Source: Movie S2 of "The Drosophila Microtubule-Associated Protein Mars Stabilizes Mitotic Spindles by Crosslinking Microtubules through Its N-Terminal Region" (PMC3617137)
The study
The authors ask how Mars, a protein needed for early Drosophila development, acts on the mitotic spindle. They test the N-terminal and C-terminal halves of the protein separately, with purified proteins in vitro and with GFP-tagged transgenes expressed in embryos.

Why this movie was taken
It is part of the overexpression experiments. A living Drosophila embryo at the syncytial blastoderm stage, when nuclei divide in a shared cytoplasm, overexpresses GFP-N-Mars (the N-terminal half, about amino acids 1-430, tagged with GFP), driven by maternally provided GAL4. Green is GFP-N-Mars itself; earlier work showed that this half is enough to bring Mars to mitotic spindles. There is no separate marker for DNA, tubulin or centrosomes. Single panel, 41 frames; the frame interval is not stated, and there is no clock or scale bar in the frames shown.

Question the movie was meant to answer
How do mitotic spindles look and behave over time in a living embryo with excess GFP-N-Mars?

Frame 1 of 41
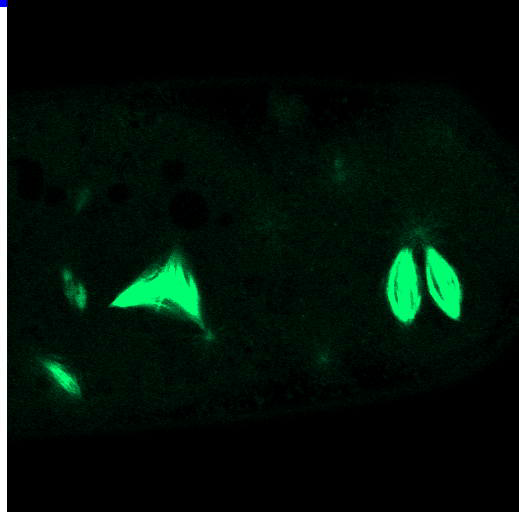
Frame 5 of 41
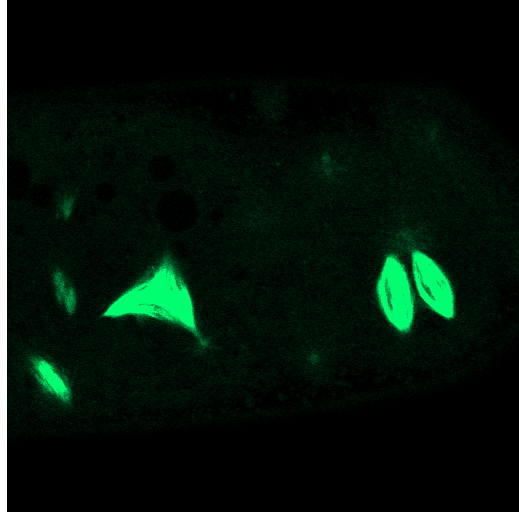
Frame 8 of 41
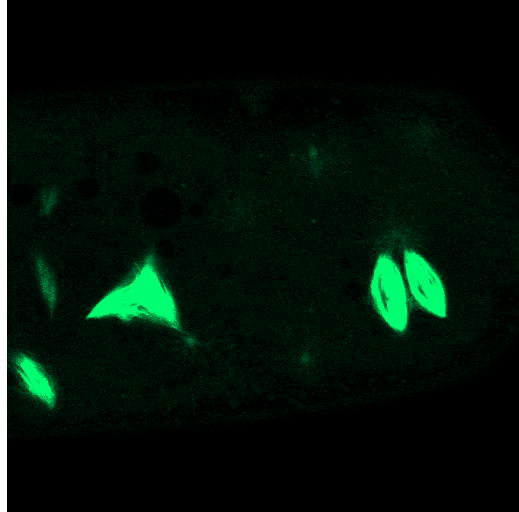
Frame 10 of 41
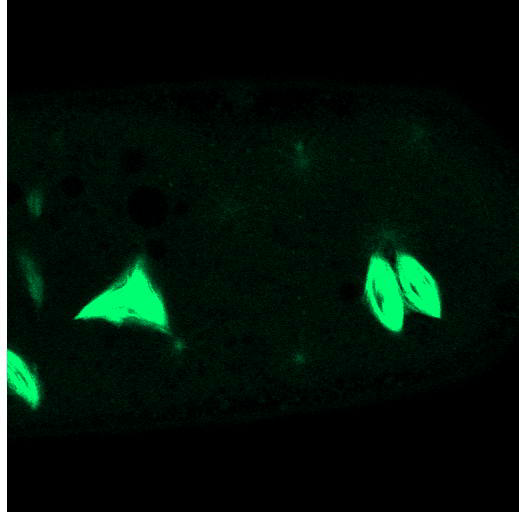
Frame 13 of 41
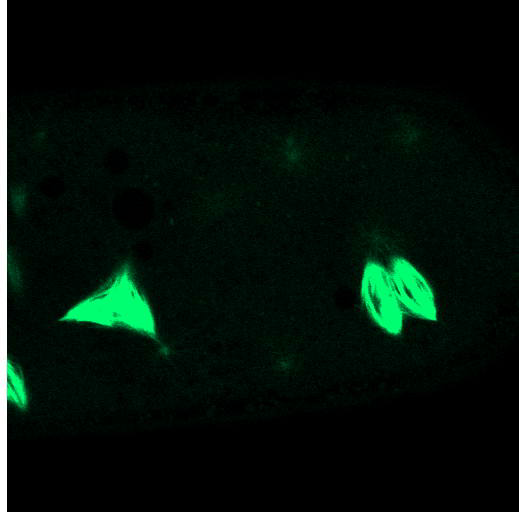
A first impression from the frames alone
The spindles look gigantic relative to the embryo. Seen: with no scale bar, the embryo outline is the only ruler. Each paired spindle is roughly a fifth as long as the visible width of the embryo, and the three-cornered array is longer. Known: a Drosophila embryo is somewhat under 200 micrometres wide, and normal syncytial spindles are only on the order of 10-20 micrometres long. Inference: these spindles could be about twice normal length or more, even allowing for a section that misses the widest plane. They may have grown through earlier fusions, polyploid chromosome content, or microtubule stabilisation by excess N-Mars. The earlier notes discuss shape and merging but not absolute size.

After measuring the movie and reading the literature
Spindles look giant but measure about normal
In one fly embryo carrying too much of a spindle-binding protein fragment, two cell-division spindles are a fifth as long as the visible embryo width, but the scale bar in the paper's figure makes them about 14 micrometres long, because the movie probably shows only a narrow slice of the embryo.

The first reader saw that spindles in an embryo overexpressing GFP-N-Mars are about a fifth as long as the embryo is wide, and inferred roughly twice normal length or more. Missing tests first: there is no original pixel size, DNA marker, focal depth or live control of matched cycle, so cause and exact enlargement cannot be settled.

The ratio is real. In one embryo, 2 of 2 paired spindles are 74-78 px long in an outline of about 352 px, 0.21-0.22, and the single triangular array is 0.26-0.27. Two further spindles at the left edge are shorter, partly out of plane.

The step to absolute size fails. Fig 3M shows the same movie uncropped with a 10 um bar. This gives 0.186 um per pixel, paired spindles of 14-15 um and an outline of only 66 um. The first reader named such a calibration as the refutation.

The bar could be wrong, so the ruler was tested elsewhere. In Movie S1, 17-19 normally dividing GFP-N-Mars spindles per frame (one embryo) have median ratios of 0.213-0.226 at the same half-peak threshold. If that outline were 180 um, nuclei would be 48 um apart, about 110 on the whole surface, too sparse for a blastoderm. So the outline is a poor ruler there; that this movie is also a shallow section is inference. Fixed spindles agree loosely: about 9.5-10.6 um in Fig 3G and J, about 10.5 um in the Fig 3L control. Rescue half-spindles are 4 um with N-Mars against 5 um in wild type.

Several measurements point the other way. The live spindles exceed the 10 um published for cycle 12. The pair is wider than Movie S1 spindles relative to outline, 30-34 of 352 px against 22-23 of 342 px, although saturation adds width. The array and the merged spindle exceed the Movie S1 median ratio. The sharp outline does not look strongly oblique. The 40 um bar in Fig 3F makes a whole embryo only about 340 um long; an equal error in Fig 3M would give about 20 um spindles. A modest enlargement therefore stays open; a giant one would need a threefold bar error.

The one fusion seen widened the spindle from 30-34 to 46-52 px and lengthened it from 74-78 to 81-88 px; the paper already reports a wider bipolar spindle.

Verdict: ratio confirmed; the giant reading is not supported, mainly an illusion of an absent scale bar and a narrow section. Nothing new remains beyond the calibrated sizes.

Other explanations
(1) Giant spindles near 38 um, outline about 180 um, bar wrong nearly threefold: about 4%. For: sharp outline. Against: the bar, and the same ruler gives impossible nuclear spacing in Movie S1. (2) Modest enlargement, about 1.3-1.5 times in length, or wider spindles, from earlier fusions, extra chromosomes or stabilisation: about 11%. For: 14-15 um against 10 um at cycle 12; pair about 35% wider than Movie S1 spindles relative to outline. Against: length ratio equals Movie S1's; cycle unmatched; different section depth would shift these ratios; saturation inflates width. No DNA marker, so untested. (3) Widening after fusion: seen once (1 of 1 fusion), from 30-34 to 46-52 px, with length from 74-78 to 81-88 px; already reported as 'a wider bipolar spindle'. (4) Saturation or threshold alone: shifts length by about 10-20%, cannot make a twofold effect.

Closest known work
PMC3617137 (source, opened, all text): same movie, scale bar, fusion and widening; no giant-spindle claim; nothing new is left beyond our calibrated sizes. PMC3080273 (opened, passages; nearest outside paper): cycle 12 embryo spindle 10 um before anaphase B, elongating about 5 um; differs in no excess Mars and one fixed cycle. PMC9671068 (opened, passages): syncytial spindles become smaller on ER disruption; opposite direction. PMC8024676 (opened, passages): yolk granule diameters, a rough ruler only. PMC9910410 (abstract opening seen in search, not opened): dual spindles in parthenogenetic D. ananassae.

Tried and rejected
Outline as a 180 um ruler: rejected by the Fig 3M bar and by nuclear spacing in Movie S1. First S1/S2 comparison used different thresholds (60 in a check); at threshold 60 S2 would have looked longer (80-85 px, 0.23-0.24), so it was redone with half of each spindle's own peak, and the length ratios matched. Outline taper: cannot tell depth, since parallel cuts of an ellipsoid have the same shape. Nuclear spacing inside S2: too few, irregular spindles. Movie S4 as a size control: nuclei only. Vacuole size: identity inferred, weak.

